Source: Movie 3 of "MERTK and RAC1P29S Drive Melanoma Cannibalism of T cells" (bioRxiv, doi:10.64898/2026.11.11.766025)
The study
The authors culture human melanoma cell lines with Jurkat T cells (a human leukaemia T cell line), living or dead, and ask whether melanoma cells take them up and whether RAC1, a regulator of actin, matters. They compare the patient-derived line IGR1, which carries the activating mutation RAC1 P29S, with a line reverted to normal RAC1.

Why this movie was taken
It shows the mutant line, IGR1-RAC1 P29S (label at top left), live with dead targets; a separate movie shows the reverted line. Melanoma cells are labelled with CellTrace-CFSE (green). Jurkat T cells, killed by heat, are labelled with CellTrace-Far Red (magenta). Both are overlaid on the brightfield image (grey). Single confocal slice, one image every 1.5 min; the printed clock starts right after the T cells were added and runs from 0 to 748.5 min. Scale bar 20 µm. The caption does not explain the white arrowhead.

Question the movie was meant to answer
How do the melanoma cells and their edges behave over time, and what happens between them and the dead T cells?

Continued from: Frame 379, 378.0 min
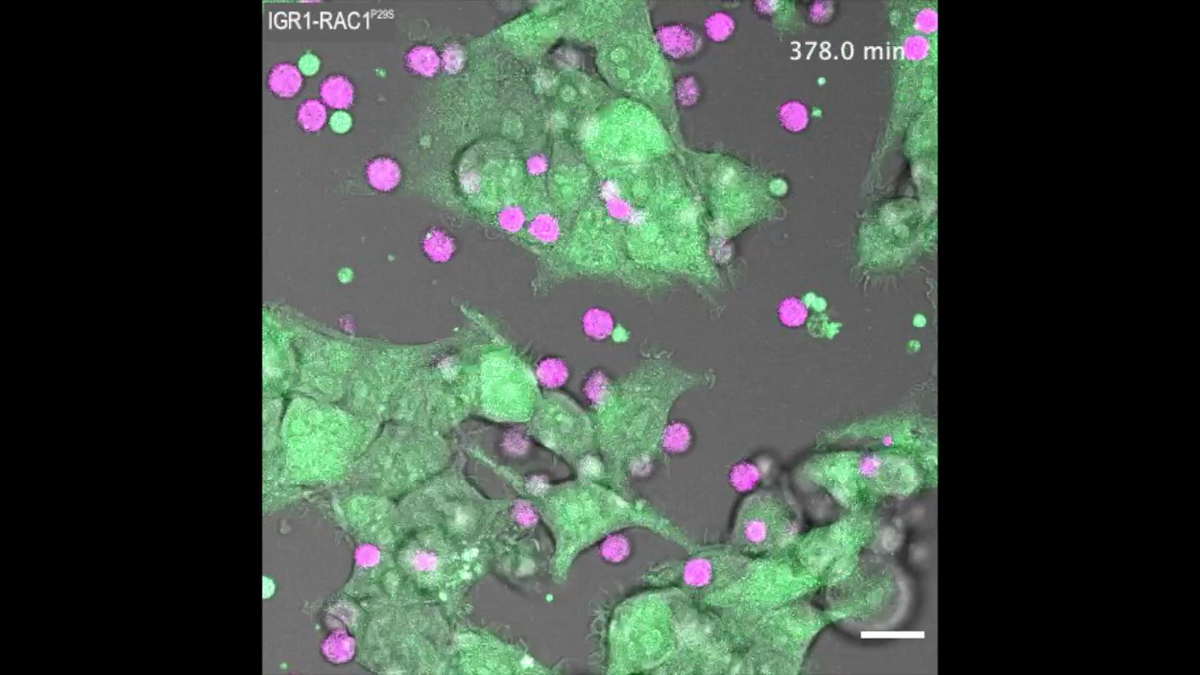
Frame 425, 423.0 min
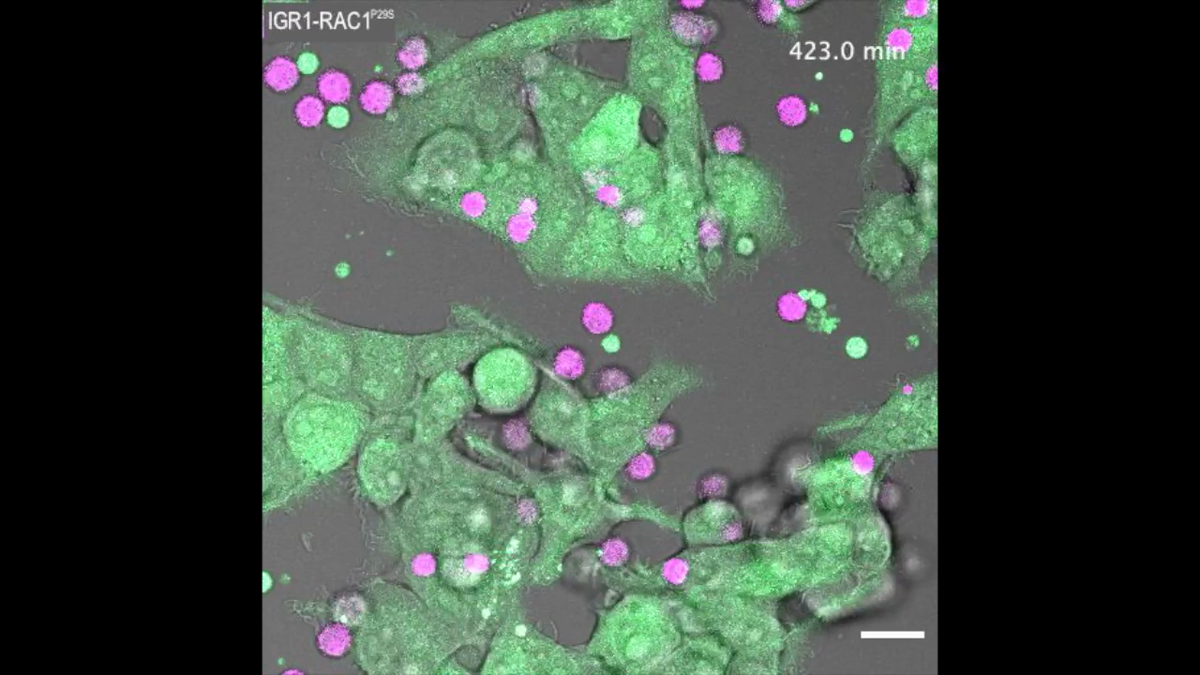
The melanoma cells are transporting corpses as their own bodies move, and one is rounding strongly. Two corpses in the lower-left group travel steadily with their host, about 16–18 µm by 423 min, and stay bright. One began near the margin and is now surrounded by CFSE, so enclosure is plausible, though host spreading could also explain it.

The upper cell pushes its left margin outward as a spiky lamella, probably RAC1-driven. A free corpse there is pale at the edge by 408 min, then a faint body behind it, fitting covering or displacement from the slice. A second slides about 24 µm along the front but stays outside.

The bright lower-left cell becomes a smooth sphere by 423 min; mitotic rounding is likely, but no division is seen.

The handed-over corpse, almost ringed by CFSE at 378 min, is ringed over only about three-quarters of its outline from about 408 min, with its outer side bare. Either its covering is slipping back, or it is inside but pressed against a membrane too thin to show. One correction: the corpse in the rounded lower-right body now lies at its edge and is paler, which weakens the earlier reading of enclosure.

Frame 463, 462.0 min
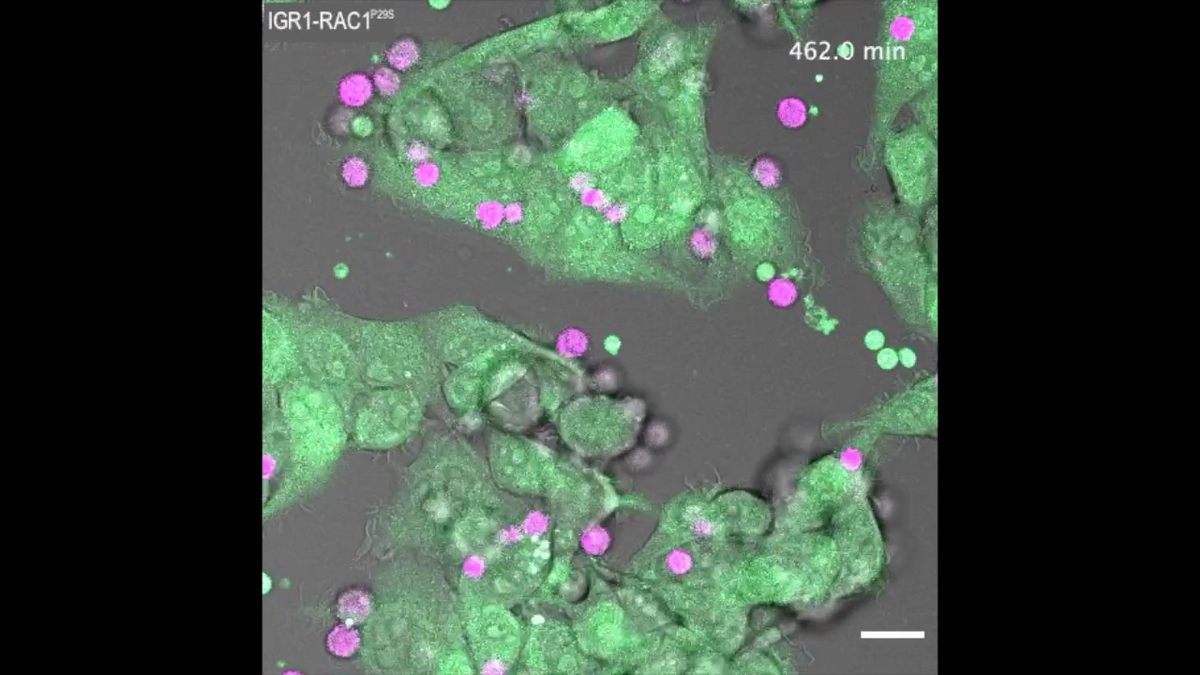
The melanoma cells are advancing around some corpses while lifting others out of the slice. The lower-right cluster covers its handed-over corpse again: the outer side is still bare at about 438 min, but by 450 min CFSE rings it completely and it stays bright at 462 min, having barely moved. Actin-driven protrusion, probably RAC1-dependent, fits better here than pulling, though sealing remains unproven. The corpse now measures about 7.5 µm, against about 9 µm when first ringed, so it may be under compression or off-centre in the slice.

In the lower-left group, the cleft's pale corpse regains Far Red and joins the two carried ones beside CFSE-bright granules; host movement may gather them. Just above, a cell keeps its fan-like process until 456 min, then withdraws and rounds by 462 min. Its attached corpses turn grey and blurred together, so the rounding cell probably lifts them out of focus; digestion would not be this sudden.

The upper cell's contents shift 10–17 µm toward its corpse-lined front, consistent with migration carrying cargo.

One correction: the smooth sphere shrinks in the slice as neighbours crowd it, without visible daughters, so mitosis is less secure.

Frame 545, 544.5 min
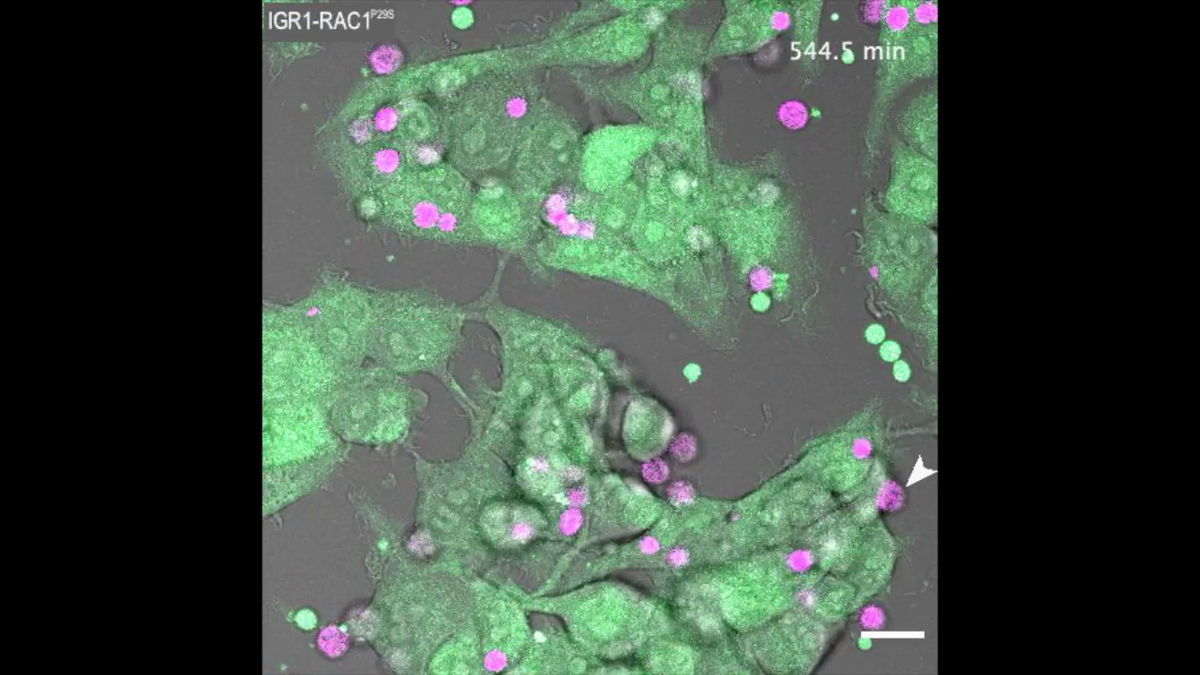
The melanoma cells are enclosing corpses by advancing around them and, in one place, by very fast uptake. At the lower-right cluster's lower margin a corpse is still outside at 522 min, passes the margin by about 525 min and then travels some 24 µm to lie bright within the CFSE outline by 532 min. It pales briefly on the way, so identity rests on continuity, but inward carriage at over 2 µm/min fits a closing cup followed by actin- or motor-driven transport. The newly marked corpse on the same cluster stays outside.

The upper cell's spiky left front spreads past corpses that were outside at 462 min. By 544.5 min at least two Far Red-positive bodies, one bright and one pale, lie well behind the edge, consistent with protrusion over or around them, probably RAC1-driven.

In the central gap, the marked corpse moves about 10 µm up to the margin bearing the CFSE-bright granules by 487.5 min, and a second corpse follows from below. Both are drawn in by about 510 min, though they may be trapped between cells.

The rounded cell stays spherical for about 80 min without dividing. Its attached corpses regain Far Red from 529.5 min, supporting earlier displacement from focus rather than digestion. The lower-left cells pull apart, leaving thin strands, and extend a process toward the upper group.

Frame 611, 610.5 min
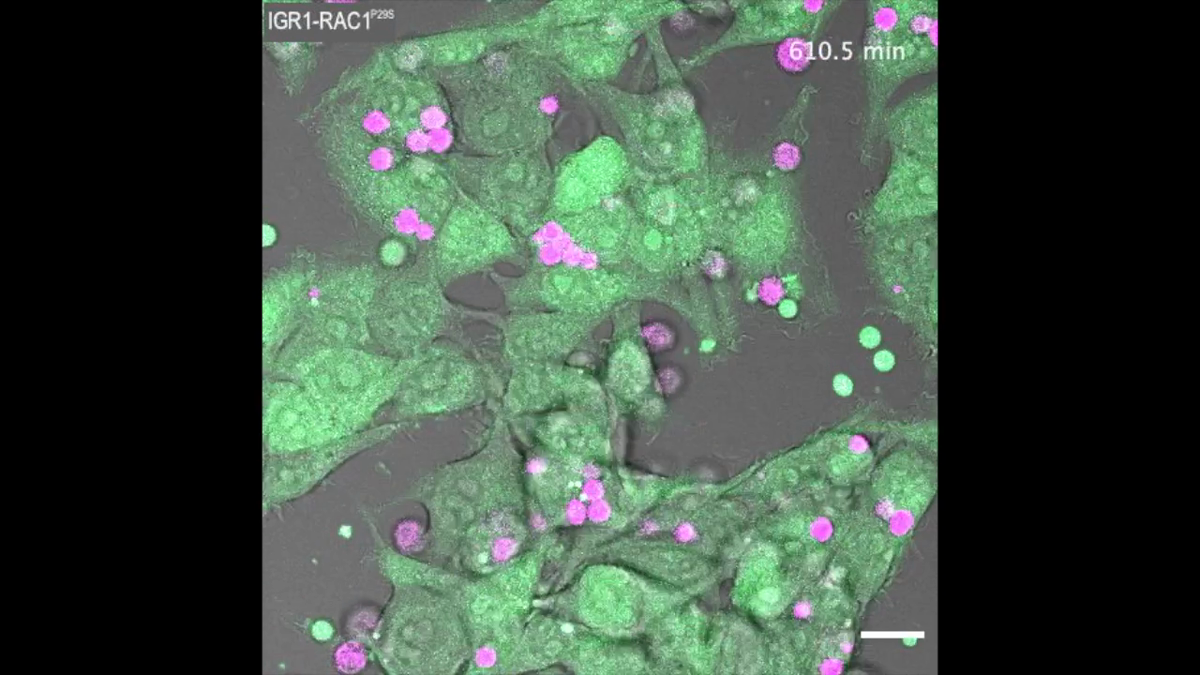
The lower-right melanoma cell completes the stalled capture at the arrowhead. The corpse still bulges from the margin at 565.5 min, but by about 570–576 min it lies within the CFSE outline, and by 610.5 min the margin has spread beyond it. Actin-rich protrusion, probably RAC1-driven, fits. The corpse also becomes smaller, smoother and brighter, as enclosed corpses often look here; the host may be compacting it, although a shift in the slice could contribute.

The upper group shows the clearest reach-and-pull so far. A thin, spiky process extends to a resting corpse by about 560 min; between 564 and 568.5 min the corpse jumps about 12 µm toward the cell, while the CFSE-positive fragment beside it stays behind. Selective movement excludes drift and fits adhesion followed by retraction, yet the corpse remains outside at 610.5 min.

The rounded cell travels about 18 µm with an attached corpse by 565.5 min, then respreads as one cell by 610.5 min, favouring temporary detachment over mitosis. In the upper group, pale bodies regain Far Red and gather beside a nucleus, perhaps by dynein transport; the central cluster also brightens. Both weaken digestion as the cause of fading. The lower-left and upper groups now join through broad protrusions.

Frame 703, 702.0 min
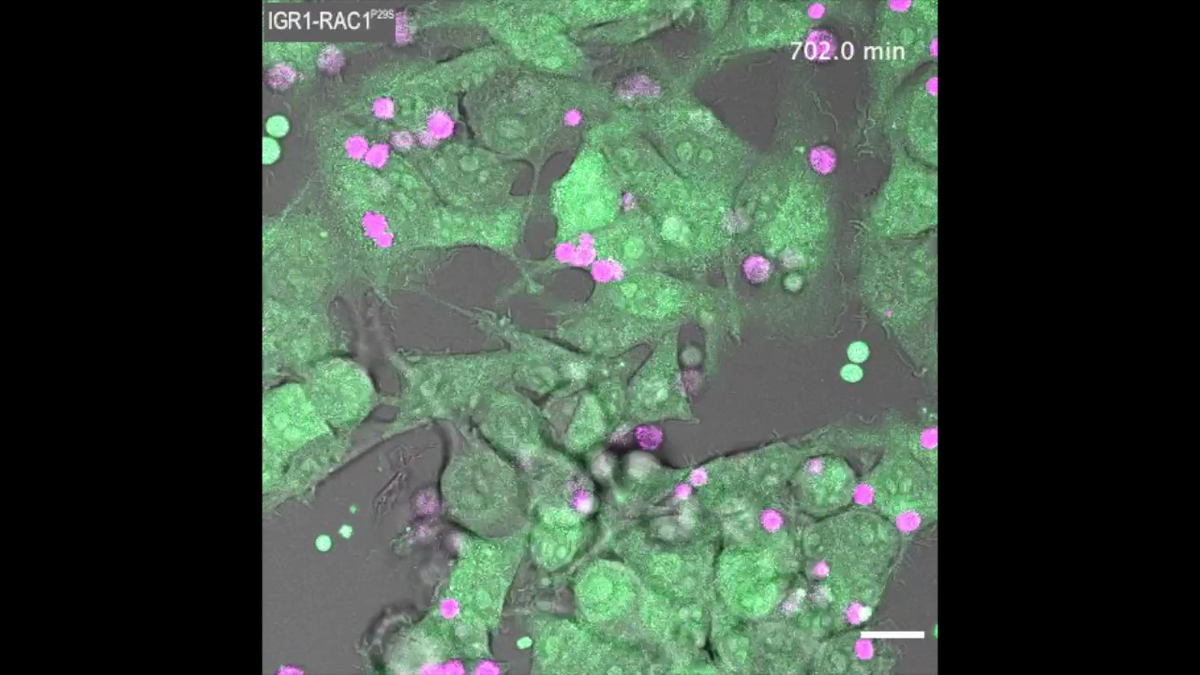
The melanoma cells are now contracting and pulling apart, which disturbs cargo they had held for hours. The junction between the lower-left and upper groups, formed by 610.5 min, proves temporary: a gap opens by 624 min and widens, leaving thin strands, as expected when actomyosin tension beats adhesion.

Below, a spread cell rounds by about 640 min. Beside it, two Far Red bodies move roughly 20 µm outward among CFSE-bright granules, perhaps host blebs or fragments. They stay bright until 688.5 min, then only pale, blurred bodies remain by 702 min. So sudden a change suggests lifting from the slice, not digestion. The central trio likewise disperses after 672 min as neighbours bulge out of focus, so it was not stably housed.

The upper group behaves differently. Its spread cells keep several bright bodies, and its right-hand lamella now surrounds a previously marginal corpse and a CFSE-positive sphere. If both are engulfed, uptake is not restricted to T cells.

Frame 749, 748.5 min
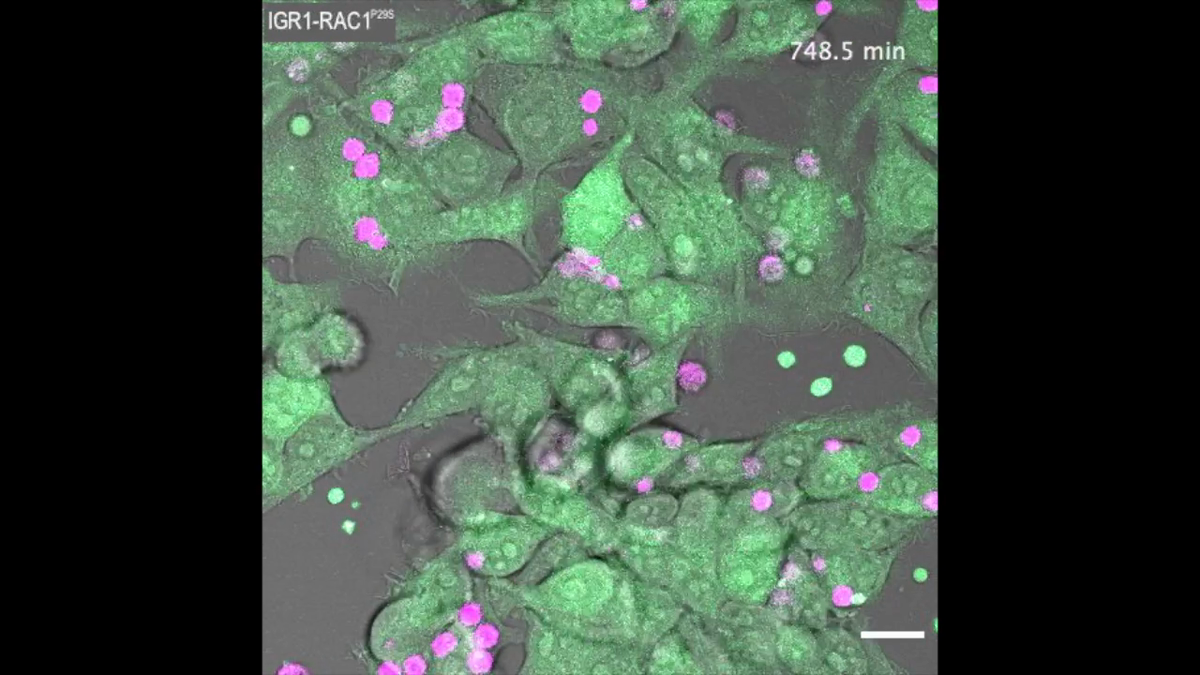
The melanoma cells end the movie still capturing and holding corpses, though capture and sealed uptake remain separate steps. Roughly half of the in-focus Far Red-positive bodies are now ringed by CFSE, whereas none were at the start. The corpse at the lower-right cluster's edge moves about 8 µm onto its margin by 709.5 min and pales; a body reappears at the same spot by about 725 min and lies within the CFSE outline, smaller and bright, by 748.5 min, fitting quick capture followed by wrapping. Above it, a corpse stays outside on the triangular cell throughout.

The upper-left cell keeps several bright bodies almost in place, the strongest sign of lasting retention. Its right-hand neighbour gains one that comes into focus without crossing a margin, perhaps from its upper surface. Nearby, the lower-margin group turns pale and irregular after 739.5 min, too suddenly to be read as digestion.

At far left, a cell withdraws its process and stays round for about 40 min, then becomes two-lobed in the last image. Cytokinesis is likely, though a large bleb is possible. Whether P29S drives this uptake needs the reverted line.

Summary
IGR1-RAC1 P29S melanoma cells handle inert T-cell corpses in separable steps: contact, traction, covering and, probably, internalisation. Fine projections and thin processes touch corpses from the start and draw some inward over 10–20 µm (12 min; 216–258 min; 351 min; 564–568 min), probably by actin retrograde flow and retraction. Ruffled margins or membrane loops then surround some within minutes (129–140, 223–231 and 522–532 min). Others are covered less steadily: a corpse handed to a second host at 367 min was almost ringed by 372–378 min, lost cover on its outer side, and was fully ringed again only by 450 min. In macrophage-type uptake Rac1 rises during engulfment and falls before the phagosome closes (PMC5380344); neither Rac1 nor actin was imaged here.

Covering is often reversible. When one spread cell rounded at 231–240 min, bodies that had looked covered were left hanging outside, and one corpse stayed tethered to a process tip for about five hours. Even so, CFSE-ringed corpses accumulate: none among 11–28 measurable bodies before 90 min, about 5 of 23 at 396 min and roughly half from 660 min, while free ones fall from 15–17 to one or two. Far Red largely persists, so digestion is not shown.

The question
Largely answered for this line. Melanoma edges are highly dynamic, alternating spiky projections, ruffles, broad lamellae and retraction, and they actively capture dead T cells. The clearest captures are at 129–139.5 min, when an outside corpse is looped by membrane and moves into the CFSE outline, and 565.5–610.5 min; at 522–532 min a corpse appears to be carried about 24 µm inward. Retention is best supported in the upper-left group at 702–748.5 min.

A single slice cannot prove that a phagosome sealed or exclude corpses between or beneath cells. A separate pHrodo movie of this line shows signal building up in the cultures, which supports true uptake. In the reverted-line movie, by the same measure, at most one of 20–39 corpses was ringed at any sampled time, and corpses lying over cells also look pale, so paleness alone is not uptake. That comparison favours a role for P29S, but it is one field each, with dimmer CFSE in the control.

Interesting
1. Enclosed corpses look smaller. CFSE-ringed bodies measure about 6–7 µm, free ones about 10 µm, and one followed from 372 to 462 min went from about 9 to 7.5 µm. Hosts may compact them; in macrophages, actin and myosin constrict targets during uptake (PMC8585483). Moderately sure of the difference, unsure of the cause, since off-centre slices could contribute. Test with z-stacks, a membrane marker and a pH-sensitive corpse dye.

2. Capture does not guarantee uptake. Some corpses are held outside for hours, even beside cells that enclose others. Tethering and engulfment may need different signals, or cells may differ in tension or capacity. Fairly sure of the pattern. Test with RAC1-activity and phosphatidylserine reporters, and by blocking Arp2/3 or myosin II separately.

3. CFSE-positive spheres may also be taken up. One is surrounded by a lamella by 702 min, so uptake may not be specific to T cells; other melanoma lines do engulf heat-killed cells of their own kind (PMC10453162). Low confidence, because the spheres' identity and enclosure are uncertain. Test by offering inert beads, dead melanoma cells and dead T cells together, with an outside-only stain.

